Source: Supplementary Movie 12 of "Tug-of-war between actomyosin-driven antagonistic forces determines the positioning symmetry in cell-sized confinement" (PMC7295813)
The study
The authors enclose cytoplasmic extract of Xenopus laevis eggs (metaphase, actin intact, nocodazole added to block microtubules) in water-in-oil droplets, as a cell-free model of cytoplasm inside a boundary. Organelles and other material gather into one round, nucleus-like body, called the "cluster". They ask how actin and myosin affect where it sits.

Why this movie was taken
It follows the cluster in one droplet. No added protein or inhibitor is mentioned, and the boundary is presumably the standard egg phospholipid layer. Left: fluorescence shown in yellow, presumably TMR-LifeAct, which labels actin filaments. Right: bright field of the same droplet; the dark round body is the cluster. Recording began about 5 min after cluster formation. The printed clock runs from 0:00 to 10:00 (min:s), 151 frames, about 4 s apart. Chamber height 60 µm. Scale bars 100 µm according to the movie description (the related figure says 50 µm, so this is unsure).

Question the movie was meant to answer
Does the cluster's position change over time, and what do actin and the material around it do meanwhile?

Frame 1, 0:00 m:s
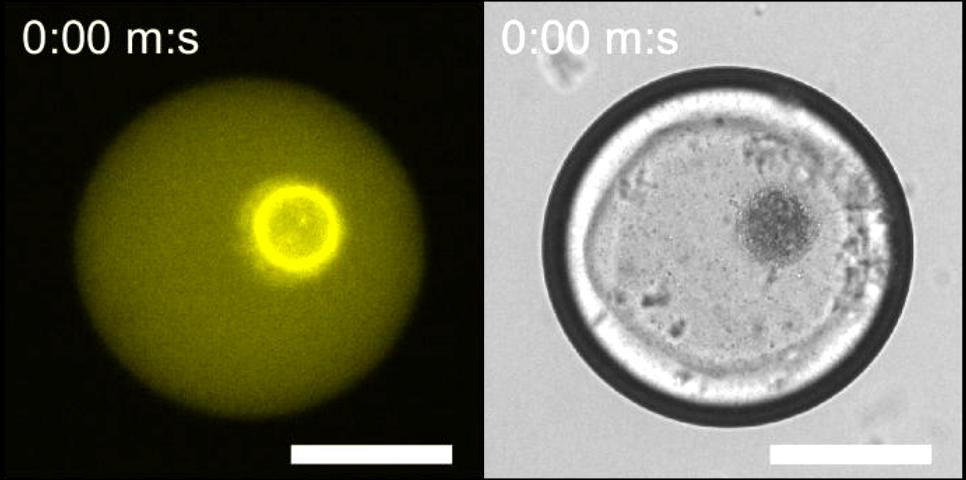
Metaphase frog egg cytoplasm fills this droplet, and its actin and myosin have already gathered organelles into one compact, nucleus-like cluster. Nocodazole blocks microtubules, so actomyosin is the main candidate for force generation. In extracts like this, actin filaments assemble continuously, myosin II contracts the network, and disassembly recycles the subunits. Contraction can sweep trapped organelles inward, while the cytoplasm resists and fluid seeps back through the mesh. A network surrounding the cluster could hold it central, whereas one linked to the boundary could pull it to one side. The movie tests how this balance evolves.

About 5 min after forming, the cluster is already off-centre, by roughly a quarter to a third of the droplet radius, but still clear of the edge. LifeAct, the presumed actin label, marks a dense shell around a dimmer core, matching the granular dark body in bright field; organelles probably fill the core and exclude much of the network. A fainter actin halo extends farther on the side facing the droplet's middle, hinting at uneven network around the shell. The remaining cytoplasm carries diffuse signal without a distinct actin cortex, and ungathered material lies near the boundary, much of it on the cluster's nearer side. One frame cannot show whether the cluster is moving or which way any force acts.

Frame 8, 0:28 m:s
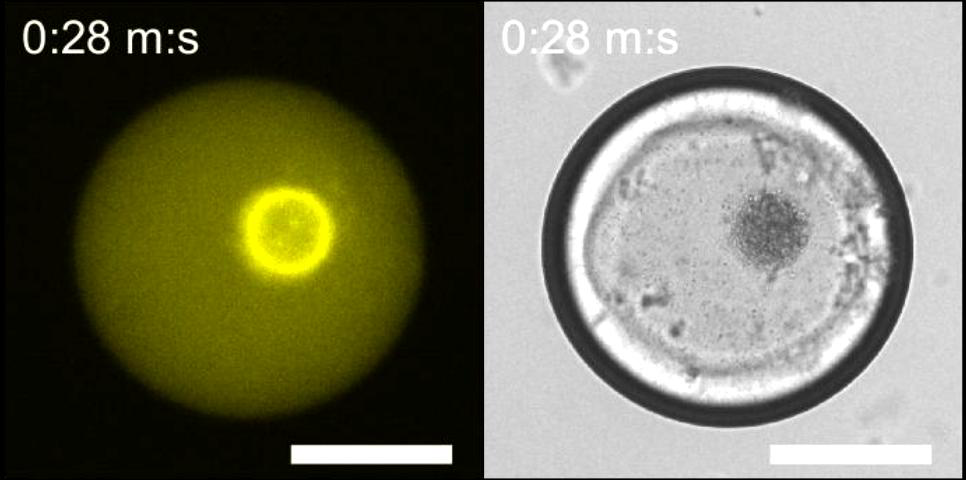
An actin wave comes in from the nearer boundary and meets the cluster, which starts back toward the droplet's middle. Its offset falls from roughly 0.3 to about 0.25 of the droplet radius, and it barely moves for the first 8 s or so before gaining speed. The shell keeps its size and round shape, so the whole body moves as one unit, and because the droplet stays put this is motion through the cytoplasm.

Very faint actin brightens between the nearer boundary and the cluster in the first seconds, while the cluster is still nearly at rest, then closes in and touches the shell by 0:24–0:28. It is therefore not a wake, and fits network assembled near the boundary and contracting inward. In similar droplets, waves starting at the boundary carry material toward the centre (PMC13639344).

The actin halo on the inner side meanwhile shrinks to a thin rim, by contraction or disassembly, so pulling from that side is an alternative. Some ungathered material near the upper boundary now stretches toward the cluster, but nothing yet shows a link hauling it toward the edge.

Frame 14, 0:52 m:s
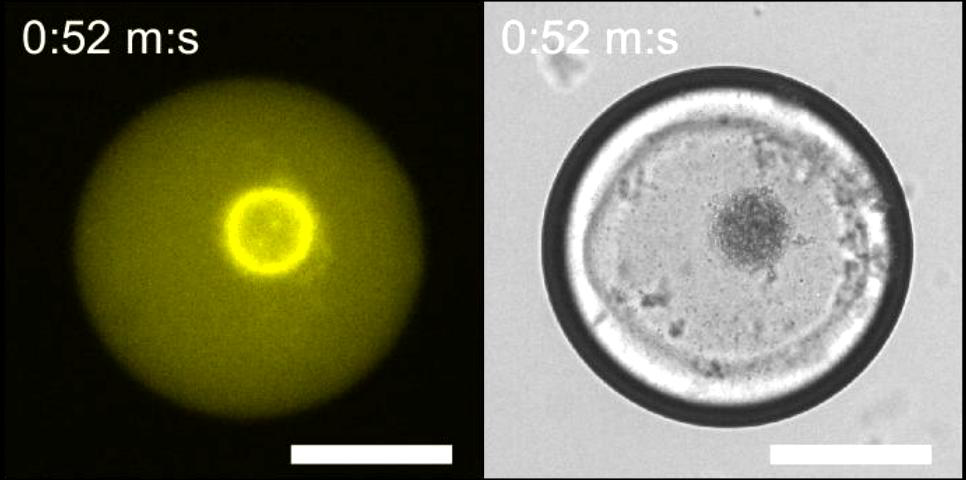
The cluster keeps moving toward the droplet's middle, its offset falling from about 0.25 to 0.15 of the droplet radius. After a slow first few seconds it advances fairly steadily, about 0.5 µm/s if the bar is 100 µm and half that if it is 50 µm. The shell stays round and constant in size. The path runs sideways from the nearer boundary rather than straight at the centre, so the force probably follows an asymmetry in the surrounding network.

That asymmetry has now reversed: the inner-side actin rim has nearly gone, while wisps hug the shell's trailing side and faint actin spreads past its flanks by 0:48–0:52. The wave is probably passing around the cluster, and network contracting behind it could push through its mesh and the fluid in it.

The cluster is also still gathering material: a clump drawn out of the upper boundary deposit joins its top between 0:32 and 0:48, and granules on the trailing side advance with it. A strand still leads to the upper boundary without stopping the cluster, so any link there must be yielding, slack or too weak to hold it.

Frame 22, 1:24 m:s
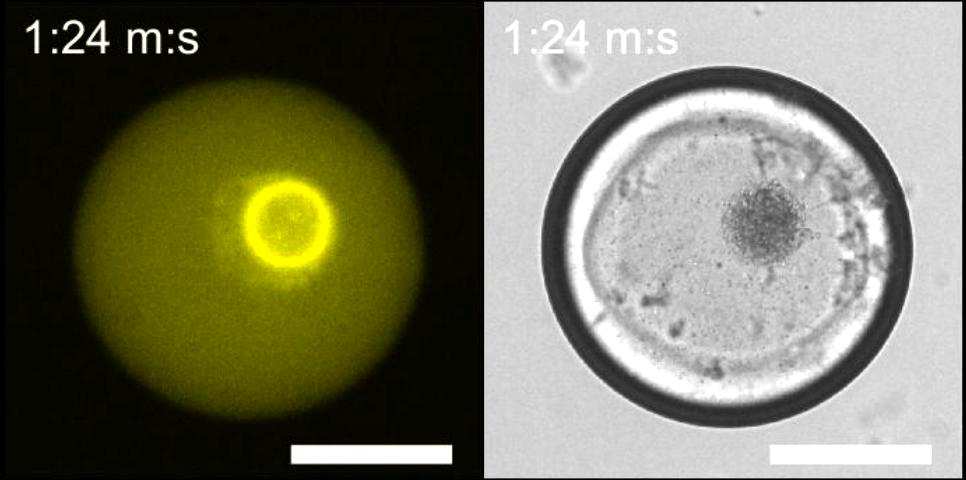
The cluster reverses and is driven back toward the boundary it had been leaving. It creeps inward until about 1:04, reaching an offset near 0.12 of the droplet radius, and pauses for several seconds. From about 1:12 it moves outward to about 0.27, at roughly 1.2 µm/s if the bar is 100 µm (half that if 50 µm), faster than it came in. The shell stays round and intact, so the surrounding forces have changed rather than the cluster itself.

The actin wave meets the inner side last. Actin gathers at the shell's flanks around the pause, while a diffuse band comes in from the far boundary, peaking midway to the centre at about 1:08. As the cluster leaves, this actin fills the space behind it and condenses into a crescent. It precedes the fast outward movement, so it is not merely a wake, and its contraction could push.

Thin, straight strands also join the cluster to the nearby boundary material at the pause, and they stay straight while they shorten. That is what contractile links would do, although LifeAct signal is not detectable in them. Pulling by such bridges and pushing by the arriving wave may both contribute, and the initial inner halo may have been left by a similar outward move.

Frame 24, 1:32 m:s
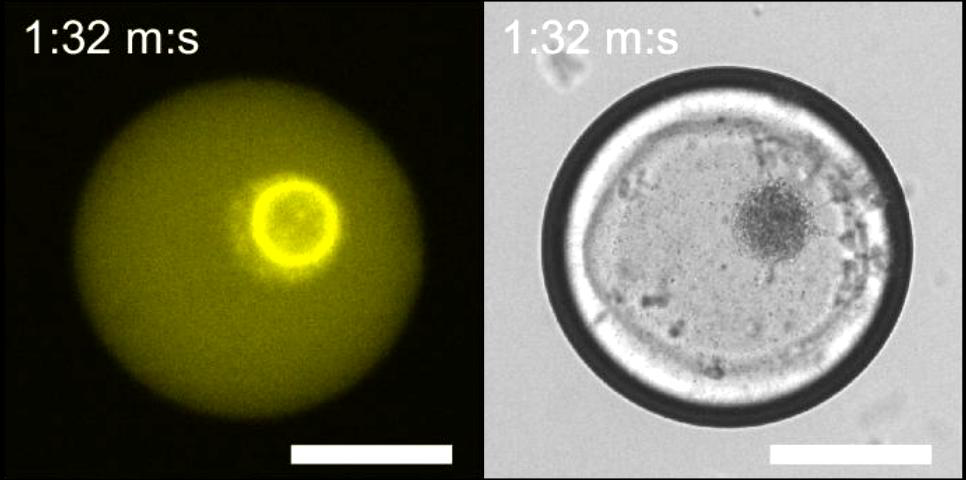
The cluster is still drifting toward the nearby boundary but losing speed. Its offset grows from about 0.27 to 0.31 of the droplet radius, close to where it started. It moves at about half the last outward speed, roughly 0.5 µm/s if the bar is 100 µm, and slightly slower in the second half. One inward-and-outward excursion has therefore taken about a minute and a half, but a single cycle does not establish a rhythm.

The actin crescent on the inner, trailing side covers roughly twice the cluster's distance, so its gap to the shell narrows as it becomes more distinct. A passive wake should lag, so this favours loose network contracting onto the shell, probably through myosin. Such contraction could push the cluster outward, with slowing as the network compacts or as boundary material resists. Fine strands still span the narrowing gap to the boundary, so pulling remains possible.

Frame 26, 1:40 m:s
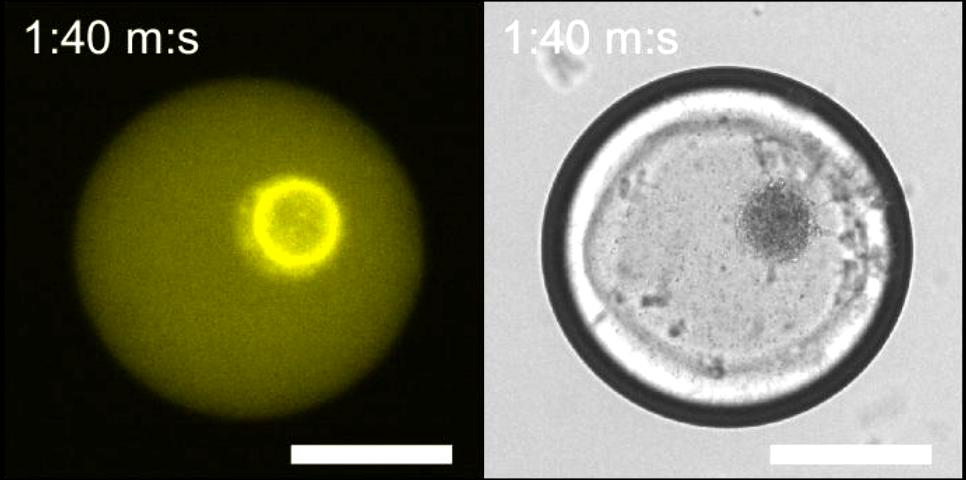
The cluster has almost stalled near the outer end of its excursion. Its offset edges from about 0.31 to 0.32 of the droplet radius, only a micrometre or so of travel in 8 s and well below its previous speed, and the shell stays round. Outward and inward forces are now probably close to balanced.

The loose actin on the inner side keeps closing on the shell, thinning from a separate, patchy crescent to a tight fringe while the cluster barely moves. This network is probably still contracting, though disassembly of its outer part could look similar. Its convergence is therefore not enough by itself to drive the cluster outward: it may now be too thin to push, or the boundary material may resist. Fine strands still span the short gap to that material, so they could be holding the cluster there or simply no longer be pulling.

A stalled cluster with a shrinking inner fringe resembles the movie's opening, just before inward motion, but no reversal is visible yet.

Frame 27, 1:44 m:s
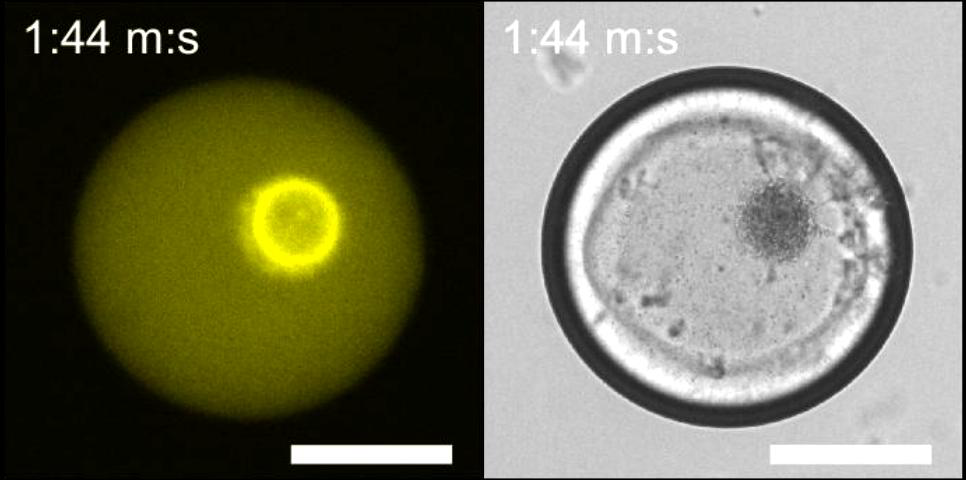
The cluster has now stopped at the outer end of its excursion, with no clear shift in either direction over these 4 s and its offset still about 0.32 of the droplet radius. The outward drive is spent or fully opposed, and the turn inward has not visibly begun.

The inner-side actin fringe still hugs the shell, only marginally tighter, so the earlier convergence is probably nearly complete. On the boundary side, fine granular strands still bridge the gap, and the one from the upper boundary now reaches closer to the cluster's top. Material there could be drawn inward by newly assembled network around the cluster, as in the previous inward phase, or the strand could be a link coming under tension. With the cluster still, it cannot simply be towed in its wake, but one frame step makes this tentative. No new actin haze is evident on that side, so the shell's surroundings have not clearly switched asymmetry.

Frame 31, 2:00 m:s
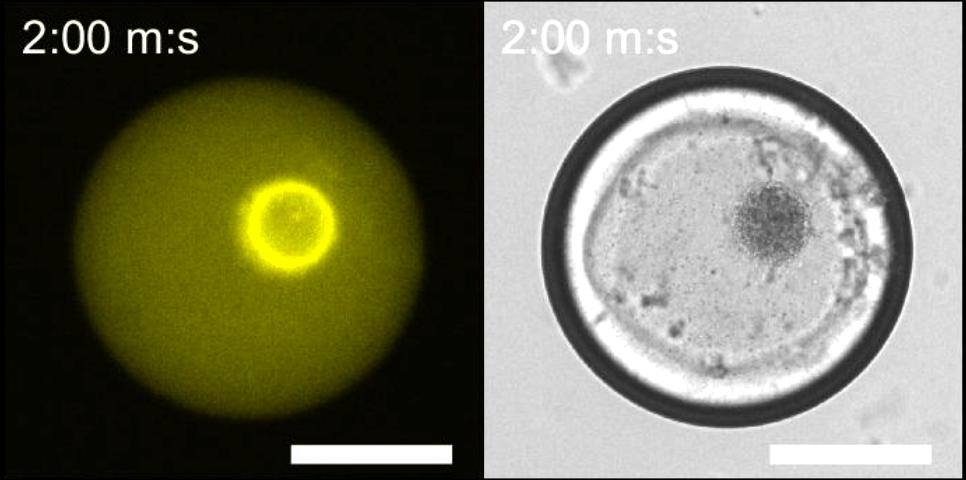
The cluster has turned inward again, so its stop at the outer end was a turning point rather than capture by the boundary. It is nearly still at first, then creeps inward and gains speed, its offset falling from about 0.32 to 0.28 of the droplet radius while the shell stays round. The previous inward move also began slowly, about 1¾ min ago, so the system may be repeating a cycle, though two onsets do not establish a period.

A new actin wave arrives from the nearer boundary as the cluster turns. Boundary-side actin starts to rise by about 1:48, when the cluster has only just begun to leave, and by 1:56–2:00 the faint haze is gaining next to the shell while the zone along the boundary dims. The network is therefore moving inward or assembling progressively inward, not trailing off the cluster. Its contraction could start the inward push, although onset of haze and of motion are too close to order firmly.

Ungathered granules near the upper boundary now reach almost to the cluster's top. Boundary strands either release or yield, since they do not stop the cluster.

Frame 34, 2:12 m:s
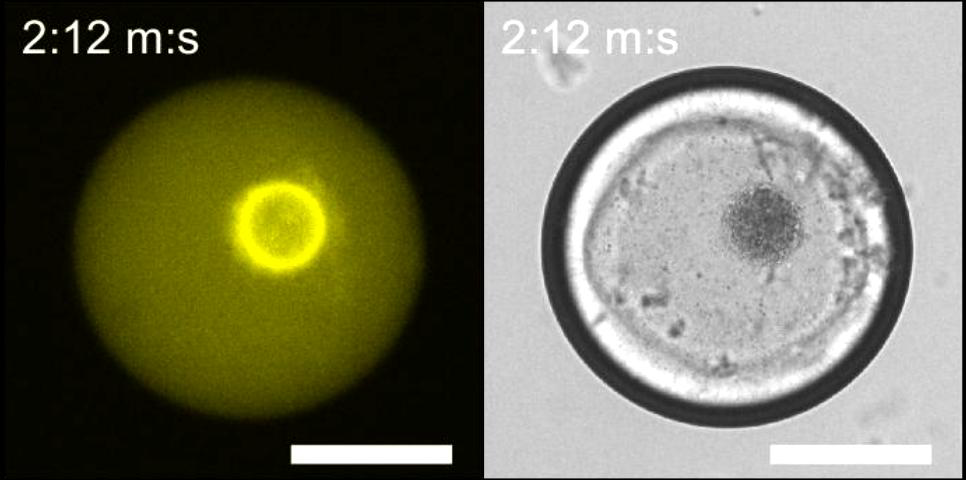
The actin wave from the nearer boundary has closed onto the cluster, which is now in its second sustained inward run. Its offset falls from about 0.28 to 0.22 of the droplet radius at roughly 0.5 µm/s if the bar is 100 µm (half that if 50), close to the first inward run. It again travels sideways from the nearer boundary rather than straight at the centre. This resemblance suggests that the same mechanism has re-engaged.

The actin haze on the upper, boundary-facing flank gathers into a patchy wisp against the shell, and a fainter fuzz appears along the trailing side by 2:12, while the zone nearer the boundary is left dimmer. Actin that appears farther out and then concentrates at the shell fits contracting network pushing the cluster inward better than network merely towed by it. The upper boundary strand now seems to reach the cluster's top, yet the cluster does not slow, so any link must be stretching, slipping or too weak to hold it.

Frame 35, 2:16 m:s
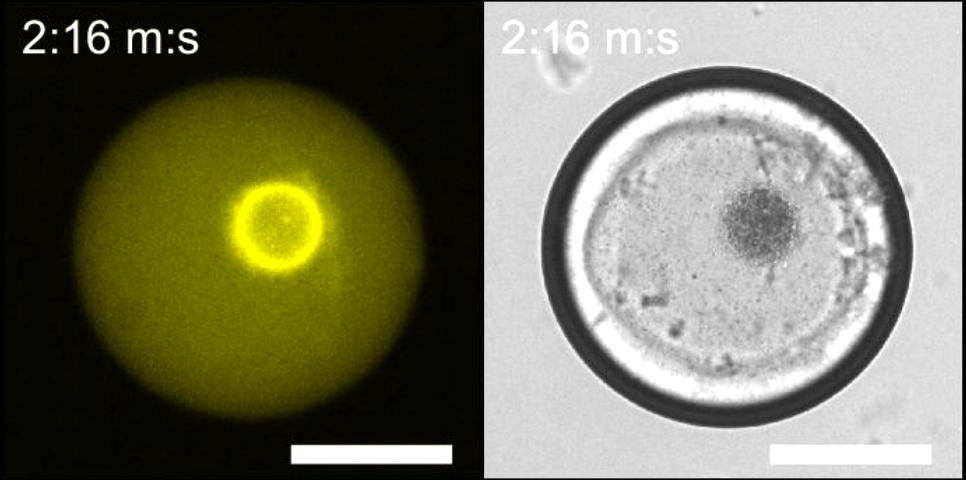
The cluster continues its second inward run without slowing, moving another 2 µm or so if the bar is 100 µm (half that if 50). Its offset falls from about 0.22 to 0.20 of the droplet radius, again mostly sideways from the nearer boundary, and the shell keeps its size and shape. The drive is therefore still engaged.

Loose actin behind the cluster is becoming more organised: the upper-flank wisp sharpens into a small spur on the shell, and the trailing fuzz now extends into a faint streak past the lower flank, slightly detached from the shell. Actin spread along the trailing side fits network assembling there and probably contracting onto the shell, pushing it inward. A streak standing off the shell is less easily explained as material stuck to it and towed, but it is faint and seen in only one frame. The upper boundary strand still reaches near the cluster's top without visibly restraining it.

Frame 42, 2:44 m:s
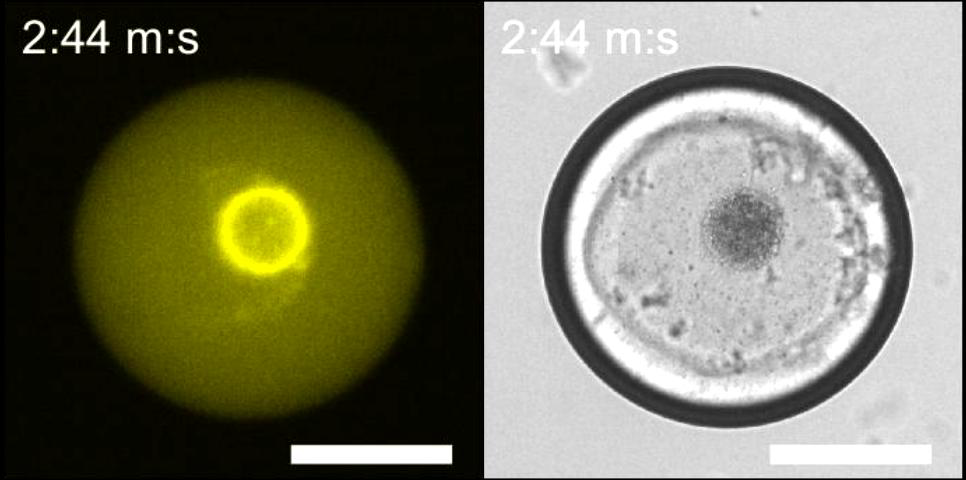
The second inward run is running out of drive near where the first one ended, as the actin wave passes around to the cluster's inner side. The cluster's offset falls from about 0.20 to 0.13 of the droplet radius, but most of that comes before 2:32. Its speed drops from about 0.5 to roughly 0.15 µm/s if the bar is 100 µm (half that if 50), and it is almost still by 2:40–2:44. The shell stays round.

The trailing streak draws in at its upper end to a small spur on the shell, while below it extends under the cluster as a faint arc standing clear of the shell. From about 2:32 a weak patch also gathers off the upper inner flank, and diffuse actin is rising closer and closer to the cluster from the far boundary. None of these lies where towed material should be. The network is probably closing in from the boundary all round, reaching the nearer side of the off-centre cluster first and its inner side last. Flank actin also preceded the 1:12 reversal, about 1½ min ago, so an outward turn may be near. No inner crescent or clear reversal is visible yet.

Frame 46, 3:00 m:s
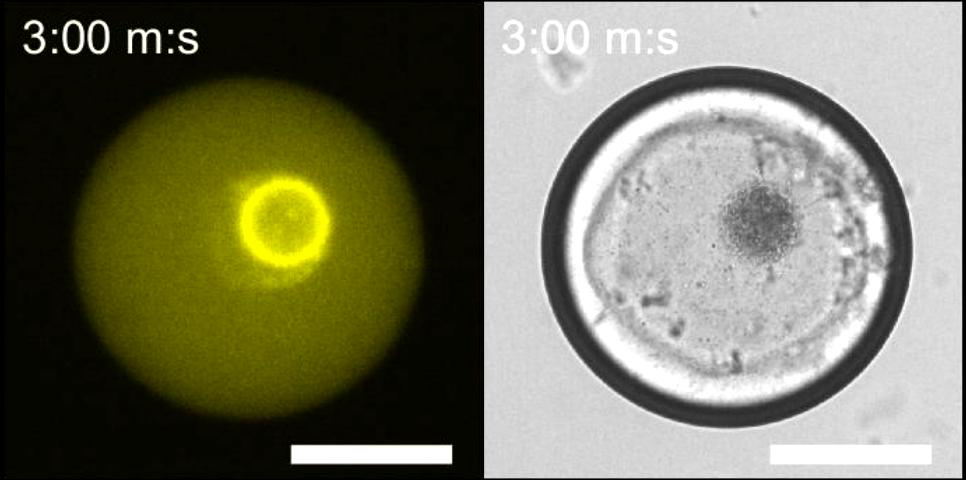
The cluster turns outward again, following the flank actin much as it did at the first reversal. It starts slowly before 2:48, then accelerates to about 1.2 µm/s by the last 8 s if the bar is 100 µm (half that if 50), and its offset doubles from 0.13 to 0.26 of the droplet radius. Outward onsets are now about 95 s apart and inward ones about 100 s, so a repeating oscillation is becoming convincing.

The detached arc beneath the cluster brightens and closes on the shell, travelling at least twice as far toward the boundary side as the shell does, while the upper inner-flank patch condenses against it. A wake could not overtake the cluster, so this loose network is probably contracting under myosin. A weak haze now begins to join the two on the inner side, consistent with a trailing network that pushes. Fine strands also span from the cluster to the nearby boundary material, so pulling could still contribute; the actin pattern alone cannot separate the two.

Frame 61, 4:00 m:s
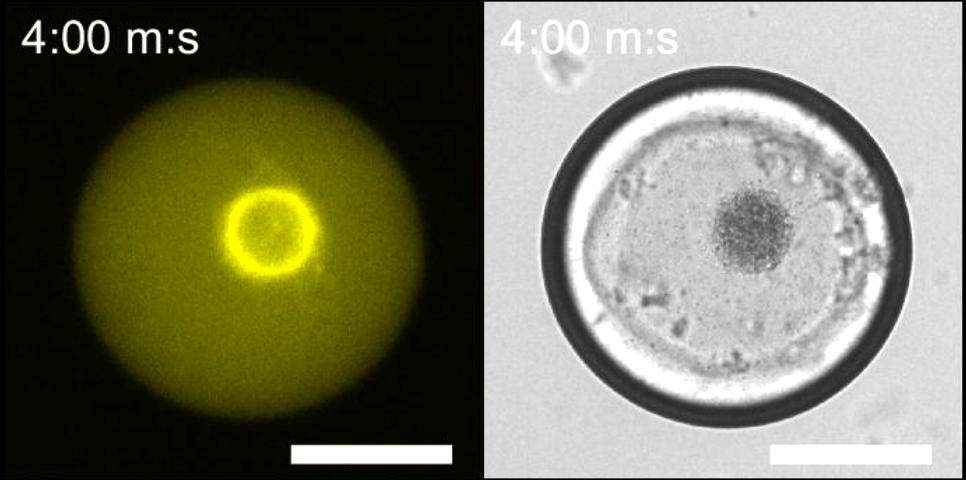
The cluster completes its second outward excursion and is well into a third inward run, so the oscillation now rests on repeated turns. It reaches an offset near 0.33 of the droplet radius around 3:12–3:16, almost the same turning point as before, lingers to about 3:24, then returns at a steady 0.5 µm/s (half that if the bar is 50 µm) to about 0.17. Outer turns are roughly 90–95 s apart, and the round shell still travels intact.

The inner actin arcs join into one crescent by 3:12, then tighten to a fringe through 3:28 as the outward drive ends, as in the last cycle. Granules strung beneath the cluster also seem to be drawn in, consistent with network contraction.

A new boundary-side wave takes over at the turn. Actin there begins to rise by about 3:24, slightly before the cluster clearly leaves at 3:28, then concentrates next to the shell by 3:36–3:40 as the zone along the boundary dims, and breaks into wisps and a lower-flank spot. Network is probably assembling near the boundary and contracting to push inward. Fading outward pull could add to the reversal, but the haze no longer looks like its consequence.

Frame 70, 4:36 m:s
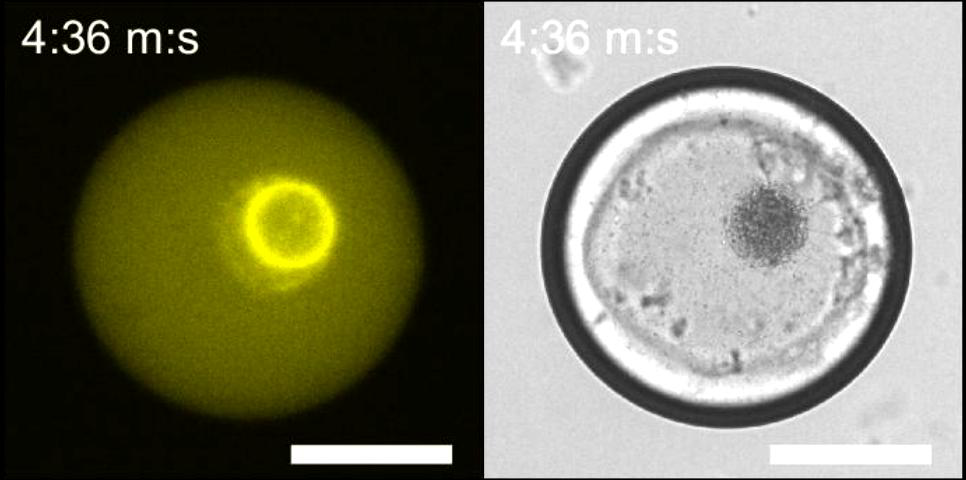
The cluster finishes its third inward run and turns outward for the third time, strengthening the case for a sustained oscillation. It slows from 4:08, hovers near the familiar inner offset of 0.12 of the droplet radius at 4:12–4:16, then accelerates to about 1.1 µm/s (half that if the bar is 50 µm), reaching 0.29 by 4:36. Outward turns remain roughly 90–95 s apart, and the shell stays round.

Loose actin again reorganises before the turn. By 4:12 a faint arc lies below the cluster, well clear of the shell, while a spur sits on top. As the cluster departs, the arc's gap shrinks from roughly 0.4 to under 0.2 of the cluster's diameter, and actin spreads around the inner side into a crescent by 4:32. Network is therefore probably assembling away from the shell, then contracting inward under myosin, in a recurring wave. It could push from behind, but boundary strands remain visible, so outward pulling, perhaps strengthening in the same cycle, is still plausible.

